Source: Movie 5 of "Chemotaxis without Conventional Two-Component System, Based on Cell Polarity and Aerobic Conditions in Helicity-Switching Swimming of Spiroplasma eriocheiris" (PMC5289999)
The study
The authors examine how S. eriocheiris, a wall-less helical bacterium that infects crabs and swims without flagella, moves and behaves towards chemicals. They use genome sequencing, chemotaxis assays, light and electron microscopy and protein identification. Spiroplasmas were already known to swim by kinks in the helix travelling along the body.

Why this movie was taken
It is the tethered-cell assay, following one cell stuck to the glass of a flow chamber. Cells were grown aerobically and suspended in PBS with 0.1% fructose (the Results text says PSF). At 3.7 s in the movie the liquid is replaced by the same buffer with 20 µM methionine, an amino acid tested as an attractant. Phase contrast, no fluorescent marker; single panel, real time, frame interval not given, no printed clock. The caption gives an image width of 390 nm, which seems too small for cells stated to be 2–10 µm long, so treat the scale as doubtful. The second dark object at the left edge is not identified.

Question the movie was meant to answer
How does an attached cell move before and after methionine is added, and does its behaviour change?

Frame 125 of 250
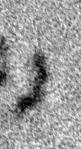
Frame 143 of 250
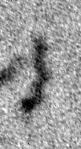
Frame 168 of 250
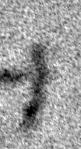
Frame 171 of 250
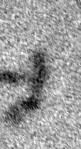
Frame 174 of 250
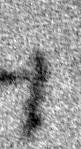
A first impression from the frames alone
Slide direction goes with the shape of the lower limb: folded while advancing, open while returning. During both advances (about 130-157 and 182-196) the lower limb is mostly a dense fold or stub (frames 129, 143, 150, 185, 193, 195), with a partial loosening at 136. During both returns (about 160-172 and 203-212) it is mostly straight or extended (frames 164, 168, 206, 207), though it bends sideways at 171. Inference: the fold may mark a helix or handedness state that sets the direction of thrust, so opening it would reverse the drive. Handedness switching is the known basis of spiroplasma propulsion. Caveats: a fold hides lower-limb length, and earlier folds (for example 105-115) produced no slide, so the fold alone is not enough and a looser hold may also be needed.

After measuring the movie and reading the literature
Stuck Spiroplasma's lower arm swings at slide reversals
In one glass-attached Spiroplasma cell the free lower arm pointed sideways in both upward slides and mostly downward in both return slides, but most of its swings went with no slide, the claimed dense fold did not track direction, and no handedness could be read.

The tests that would settle this finding cannot be run here: handedness cannot be read in so small and blurred a phase-contrast movie, and no second tethered cell was filmed. The test that could be run on single events came out against a simple rule. Of 14 swings of the lower arm, only 3 were followed by a slide in the expected direction (3 of 8 to 4 of 20 at other thresholds).

A Spiroplasma cell swims by switching stretches of its helix between handednesses; the boundary, a kink, travels along the body and turns its two sides against each other. Here one cell is held near its middle with two free arms.

What is seen, in one cell and 2 of 2 cycles: the upper end rises about 15 px in frames 130-150 and 180-194 and falls back in 160-172 and 196-212. The lower arm lies about 41 degrees to the side in both advances and 20 and 9 degrees from straight down in the returns. The difference persists at matched positions.

The reader's contrast was a dense fold against an open limb. That part fails: the knob is as dark in return 1 as in the advances, and darkness does not track direction in this window (p 0.33 and 0.48). Much of the stub is geometry, one pixel of lower reach lost per pixel of rise (slope 1.03). The angle itself is borderline by phase randomisation (p 0.06 and 0.08), and before frame 110 it predicts nothing (rho 0.04 and 0.13). Over the whole movie both measures correlate with velocity (0.49 and 0.36), and two early folds did go with 2-3 px rises, so a weak link is not ruled out.

At both reversals, and nowhere else, the upper end also flips far right (153-154, 200-201). Arms turning around a grip fit ordinary kink or helicity switching. That is inferred, not shown. Order in time does not show that the arm drives the slide: it drops about when return 1 starts but just after return 2 starts, and advance 2 begins before the arm swings aside. The neighbouring cell swings away just before return 2, though not before return 1, so contact is not excluded.

The source paper reports the two reversals. Its Figure 4F-G shows the arm folded, straight and dropping into the kymograph box without comment. The nearest paper I opened, PMC9710875, shows free parts of glass-bound cells rotating with some reversals. What is left as new is a description of arm direction in one sliding cell. The specific claim, a fold state that sets thrust, is untested and unlikely as stated.

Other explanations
(1) Passive limb: shape follows the slide. For: slope 1.03 exchange; return 2 starts at about 196 and the 28-degree crossing is 198; the edge is already rising from about 174, before the swing to the side at 179. Against: arm is down at 159-160, at or just before return 1; angle differs at matched position. About 20% as the whole account.
(2) Fold as a helix/handedness state that sets thrust (reader's reading). For: arm direction fits both cycles. Against: 3 of 14 swings matched, knob darkness fails, arm opens at 136 during advance, handedness unreadable. About 5%.
(3) Neighbour contact or flow. For: the neighbouring cell lies horizontally towards this cell in 143-193 (apart from 144-146, when it tilts down), spanning most of the slides; its arm reaches towards the lower knob at 144-147 and 194, and it swings away at 194-195, one or two frames before return 2; liquid exchange is stated at about frame 111. Against: return 1 starts at about 160, over 12 frames after the first contact, with the neighbour unmoved; return 2 finishes with it gone. Timing in 1 of 2 reversals, so not excluded. About 10%.
(4) Chance alignment of two slow signals: phase-randomised p 0.06-0.08 with two cycles. About 15% for the direction coupling alone; it overlaps with the others.
Foreshortening or focus probably makes the knob: it thins to a limb at 136 and 171, so it is not a permanent swelling.

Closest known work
Nearest: PMC9710875 (opened in passages): Spiroplasma and syn3Bsw cells partly bound to glass, whose free part rotates 'with some reversals', read as helicity switching causing helix rotation. Same: free arm of a bound cell moving with reversals. Left as new: only a description, in one cell and two cycles, of arm direction during sliding through the grip.
PMC5289999 (source, opened): same cell and reversals; arm visible in 4F-G, not analysed.
PMC8432965 (opened): reversed kink travel reverses swimming; free cells.
PMC6244147 (opened): first kink changes helicity and orientation, second restores; free S. citri.
PMC13310577 (opened): pole-attached syn3 cells move though kinks do not fully reach the attached pole.
PMC9663586 (opened): nothing on tethered reversal in passages read.
PMC7434897, PMC2237901 (abstracts only): back-and-forth motion of held spirochetes, different motors.
Nakane 2020 was not found in the searchable set.

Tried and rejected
Knob darkness as the fold: no direction signal in 125-214, though weakly positive over the whole movie (0.36) and in frames 1-110 (0.36-0.37), the latter resting on two small shifts. Limb reach as a fold measure: mostly geometry. Single-swing rule: 3 of 14. Repeated frames: none. Neighbour contamination of the upper edge: early small shifts survive narrower bands and other thresholds; the upper-arm area used in a check may include some neighbour ink in 143-193. Permanent swollen pole as in Movie 2: knob thins at 136 and 171. End bend in Movie 3: no clear rule, crude segmentation. Physical scale: not attempted, caption width implausible.

